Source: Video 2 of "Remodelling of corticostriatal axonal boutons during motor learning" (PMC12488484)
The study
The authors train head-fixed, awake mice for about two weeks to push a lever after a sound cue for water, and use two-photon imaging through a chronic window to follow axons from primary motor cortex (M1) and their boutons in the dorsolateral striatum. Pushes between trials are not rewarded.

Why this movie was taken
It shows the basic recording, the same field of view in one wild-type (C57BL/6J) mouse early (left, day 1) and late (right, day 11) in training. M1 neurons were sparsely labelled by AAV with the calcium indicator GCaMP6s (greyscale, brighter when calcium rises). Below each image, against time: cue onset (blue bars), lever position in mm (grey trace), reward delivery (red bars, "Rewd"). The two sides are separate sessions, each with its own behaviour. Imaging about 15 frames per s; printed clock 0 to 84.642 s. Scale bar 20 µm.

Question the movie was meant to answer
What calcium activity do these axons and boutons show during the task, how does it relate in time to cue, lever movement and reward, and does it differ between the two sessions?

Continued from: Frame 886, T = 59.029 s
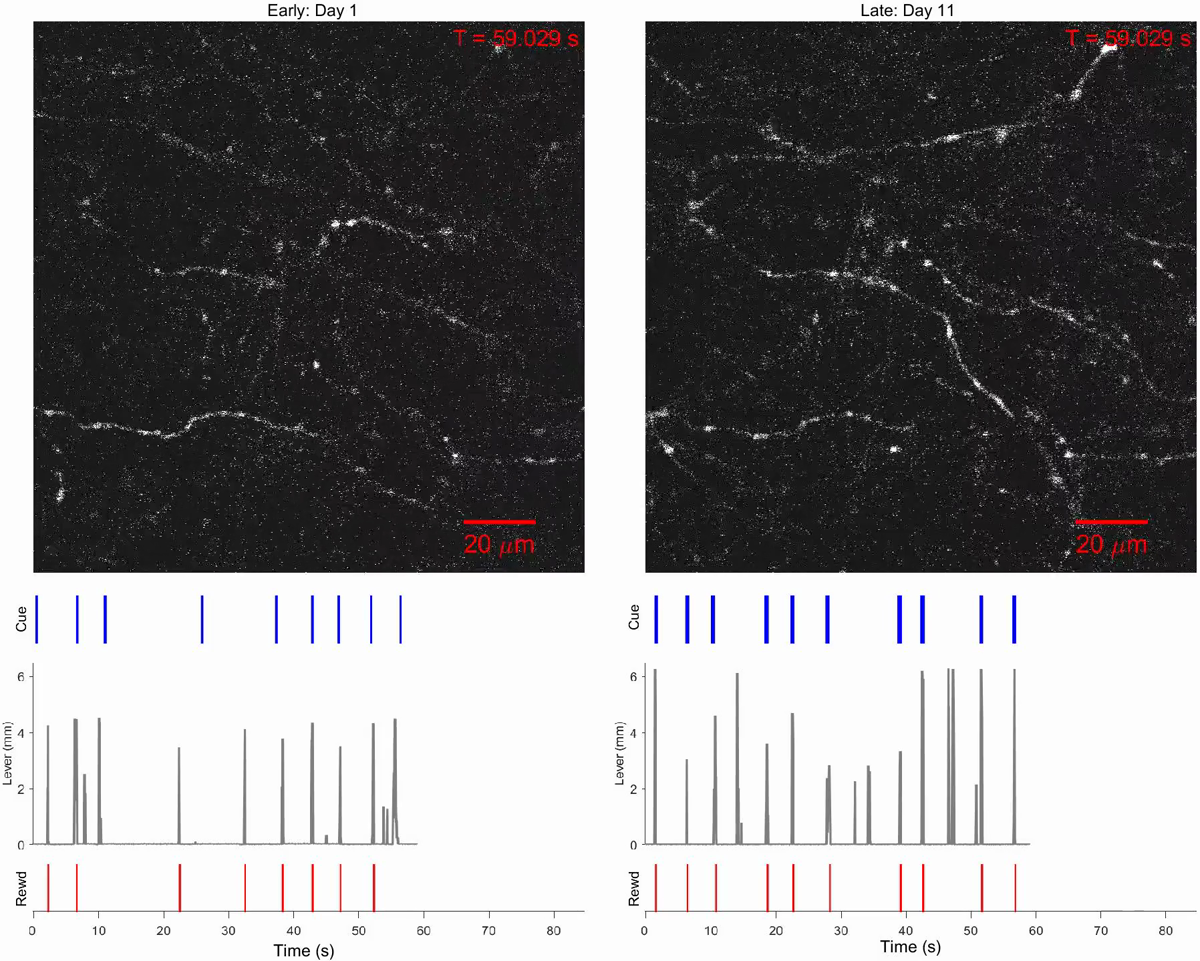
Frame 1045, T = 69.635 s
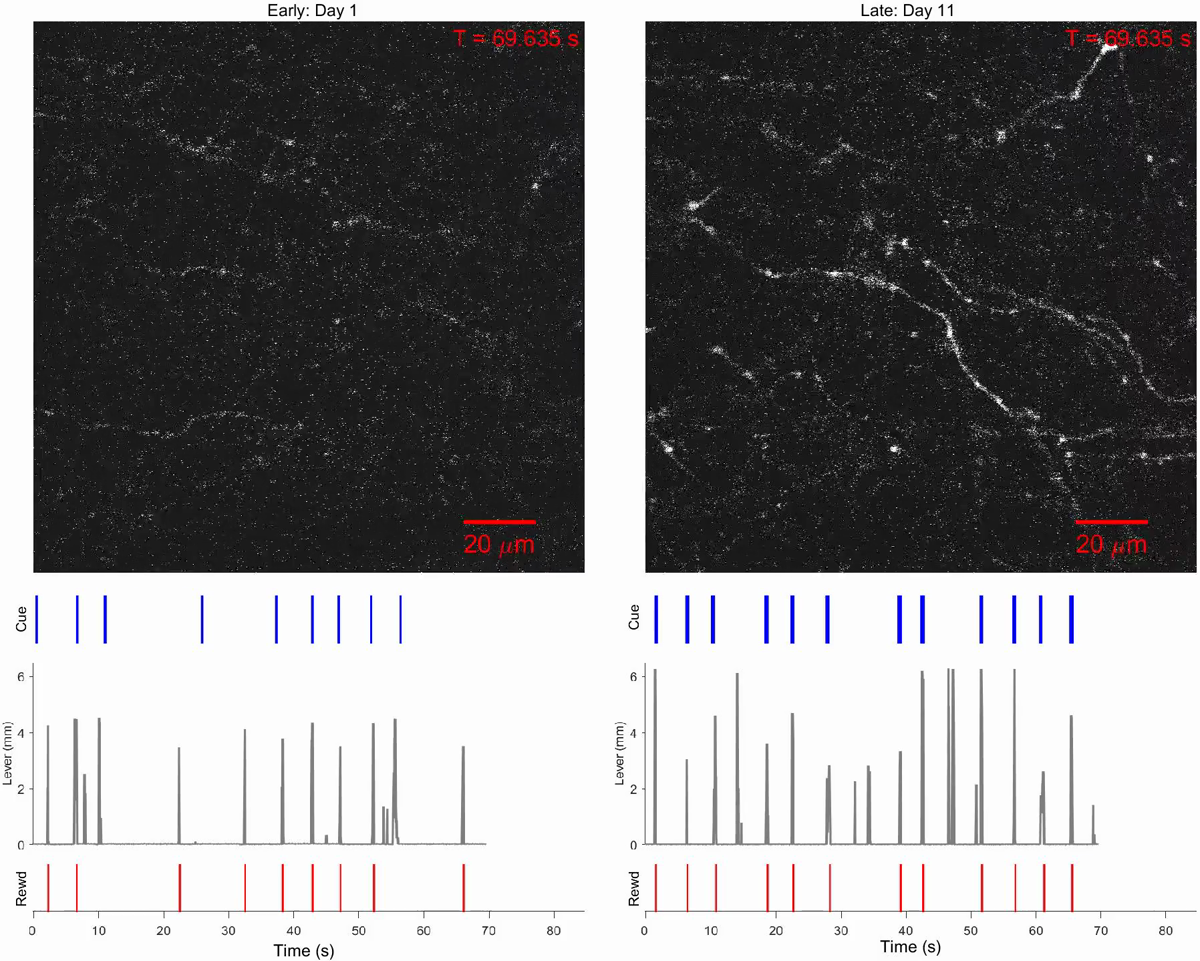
On day 11 several axons are bright between pushes and dim around them. The bending axon, still bright at 61 s, falls just after the smaller rewarded push, remains dimmer 3 s later, falls again after the 65.4 s push, then shines from about 67 s until nearly 70 s. The upper-right axon follows the same time course. The long middle axon peaks at 64.0 and 68.2 s, about 3 s after each of these rewarded pushes, as it did several times before, so delayed activity linked to licking, outcome or waiting explains the 64 s episode better than anticipation of the next cue. The short left axon instead peaks about a second after both pushes, as expected of movement-related output. The lower-right axon is not bright at the 60.7 s cue but starts near 64.8 s, just before the 65.2 s cue, so its pre-push flare recurs without being a fixed rule.

On day 1, several axons remain moderately active before the 66 s push, which probably earns reward in the trial cued at 56.5 s. Within 4 s most have dimmed, but an upper-right bouton lights at about 67 s and an upper axon rebrightens by 69 s, so reward does not guarantee a shared burst.

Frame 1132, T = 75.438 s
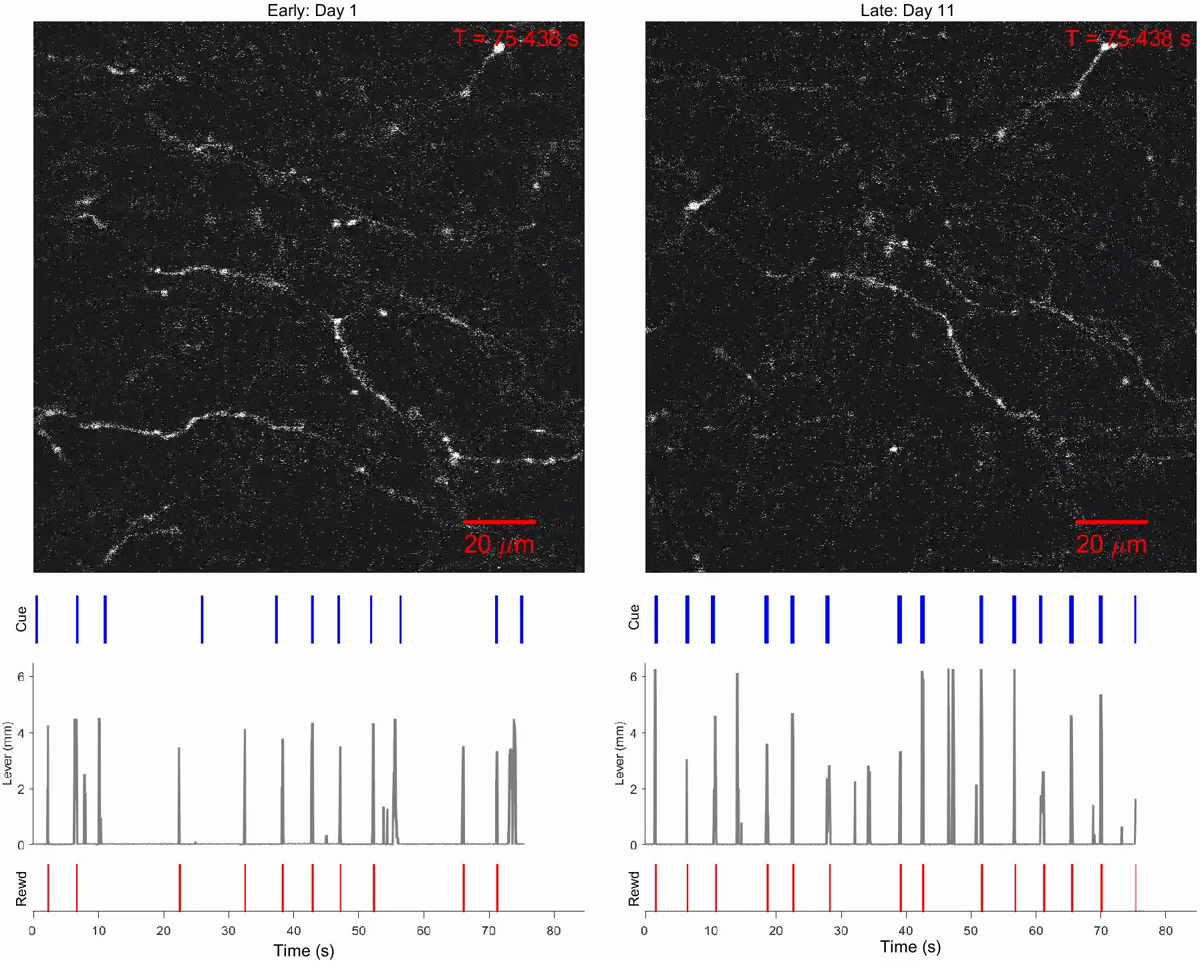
On day 1 the cortical input returns in two steps, reward-trial activity in one axon first and then a shared burst. The wavy axon lights by 72.6 s, just over a second after the cued, rewarded push near 71 s, while most neighbours stay quiet. During a cluster of unrewarded pushes from about 73 to 74.3 s the field stays dim. Between 74.2 and 74.6 s the wavy axon, the downward-bending axon, a right-hand branch and an upper-right axon start together, and by 75.4 s they shine. They start before or as the cue at about 75 s appears, so the cue probably did not trigger the burst; the pushing or accompanying movement is likelier, as in the three earlier large bursts. These paths match axons active on day 11, so the same axons probably persist across training.

On day 11 the bending axon dims after the 70 s rewarded push, then rebrightens by 72.6 s, before the small 73 s push, together with the upper-right and long middle axons. The rise at that delay favours activity linked to licking, outcome or waiting over the lever push itself. The lower-right axon gives no clear flare at the 70 s cue or the 75 s one.

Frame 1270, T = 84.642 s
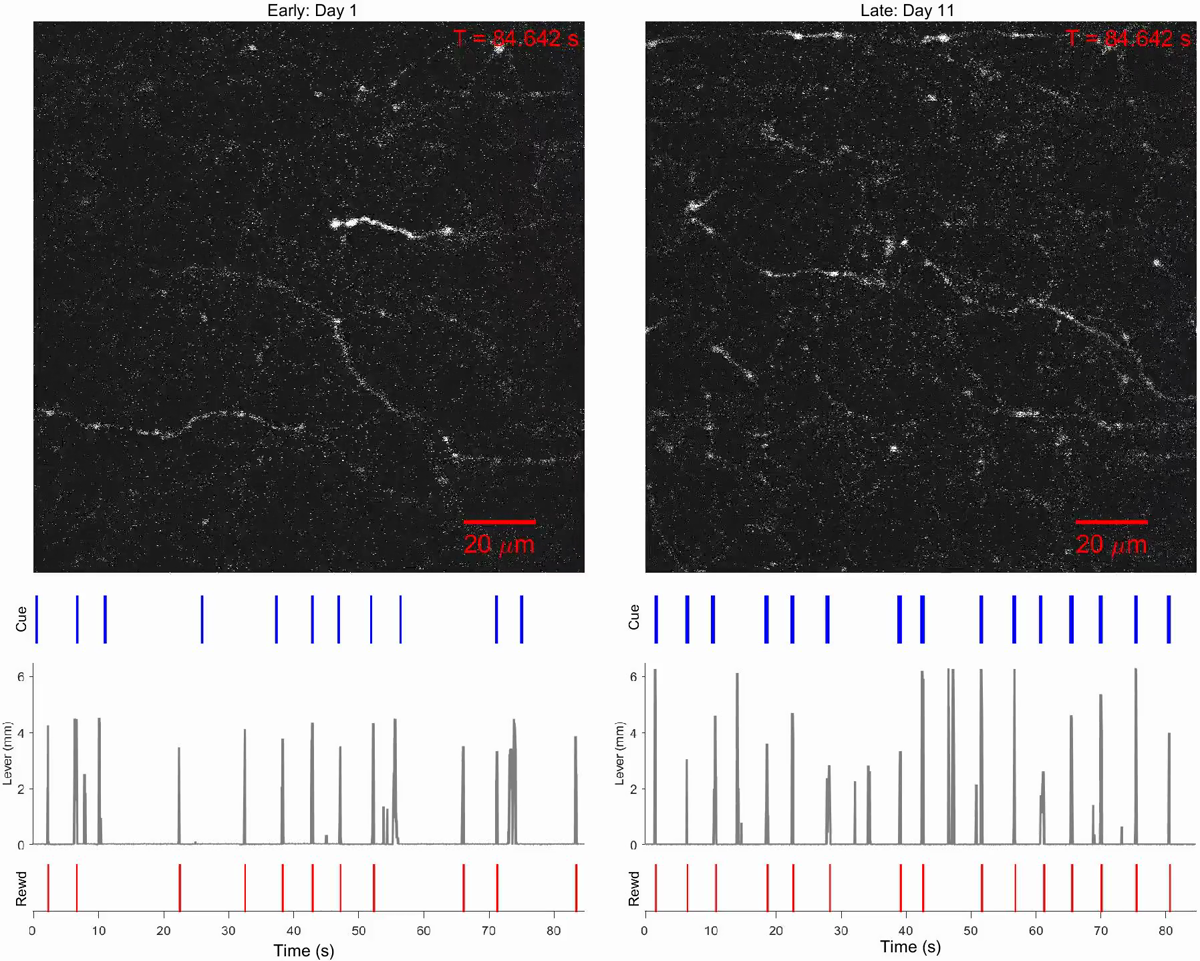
On day 1, M1 axons stay active after the mouse stops pushing, so their output does not simply encode lever movement. The axon with paired boutons, probably the short beaded one followed earlier, brightens from about 75.2 s, a second after the push cluster and just after the cue, and is bright along its length by 77.0 s. It dips, then rises again near 80 s with no push, so new firing rather than slow decay probably sustains it; licking, posture or waiting could drive that. The bending axon stays bright for about 8 s, and the lower-right axon brightens afresh near 78.6 and 80.5 s, also without a push. The wavy axon dims, then rebrightens modestly about a second after the rewarded push near 83.4 s, as it did near 72 s.

On day 11 the long middle axon and neighbours are active at 80.0 s, before the next cue, and dim after that push and reward, while the short left axon peaks a second after the push. An upper-edge axon appears faintly just before the cue, brightens strongly from 81.4 s and is still rising at the end, with several other axons active again by 84.6 s. The mouse answers both day-11 cues within half a second, against about 8 s on day 1, but one session each cannot show that its axonal timing was learned.

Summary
M1 axons carry cortical spikes into the dorsolateral striatum; spikes open calcium channels in boutons, triggering glutamate release. GCaMP6s reports that calcium with a lag and slow decay, so it shows cortical input but not the striatal response. On day 1, the largest shared bursts started at about 8.3, 10.7, 56 and 74.5 s, each within about 1 to 2 s of the start of unrewarded pushing, and a smaller one followed the rewarded push at 22.4 s. The short axon with paired boutons faded slowly over about 40 s and was relit from 56.0 and 75.2 s. On day 11, different axons took different times. A short left axon rose within about 1 s of most rewarded pushes, the long middle axon often peaked about 3 s after them, and the lower-right axon flared just before some cues. The bending axon stayed dark through nine rewarded pushes, then was bright around 59, 68 and 73 s, within field-wide bursts. Many axon paths match across days, so the same axons probably persisted.

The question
The movie answers this partly. Activity is often shared along an axon's visible length, but timing differs between axons and trials. On day 1 the largest bursts followed unrewarded pushes and began no later than the next cue, so no new cue or reward is needed; rewarded pushes gave no consistent field-wide rise. On day 11 the short left axon rose in 11 of 14 rewarded pushes, against weak and patchy rises after unrewarded ones, while the long middle axon's delayed rise was clear in 9 of 14 and absent on average after unrewarded pushes. The bending and upper-right axons dimmed just after pushes. Pre-cue starts occurred in the lower-right axon (26.8, 37.6, 55.4, 64.8 s) but not on most trials. Cue, push and reward nearly coincide on day 11 and licking is not shown, so causes cannot be separated; elsewhere, trained M1 layer 5a neurons represented the lever movement far more than orofacial movement (PMC10601372). Behaviour differs clearly: all 15 day-11 cues were answered within about 1 s, whereas four of 11 day-1 trials took about 7 to 12 s. A learned change in axonal timing is not established from one session each.

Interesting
1. The short left axon was the most reliable push-linked signal on day 11, yet its path was almost silent on day 1. Its M1 neuron may have joined the push-related output with training. The day-11 timing is fairly sure; recruitment is a guess, since focus or expression could differ. Test with daily imaging and a calcium-independent marker.

2. The large day-1 bursts followed unrewarded pushes, whereas unrewarded pushes on day 11 gave none. Early pushes outside a trial may come with wider body movement, or missing reward may itself be signalled. Four bursts give low confidence; limb and face video with randomly omitted rewards would separate these.

3. The isolated bright spot on day 11 stayed steady throughout, and no comparably bright spot lies at the matching place on day 1. Steady brightness argues against an active new bouton; autofluorescent material, an indicator-filled swelling or a quiet bouton is likelier. Confidence is moderate. A second emission channel and daily z-stacks with a structural label would tell.

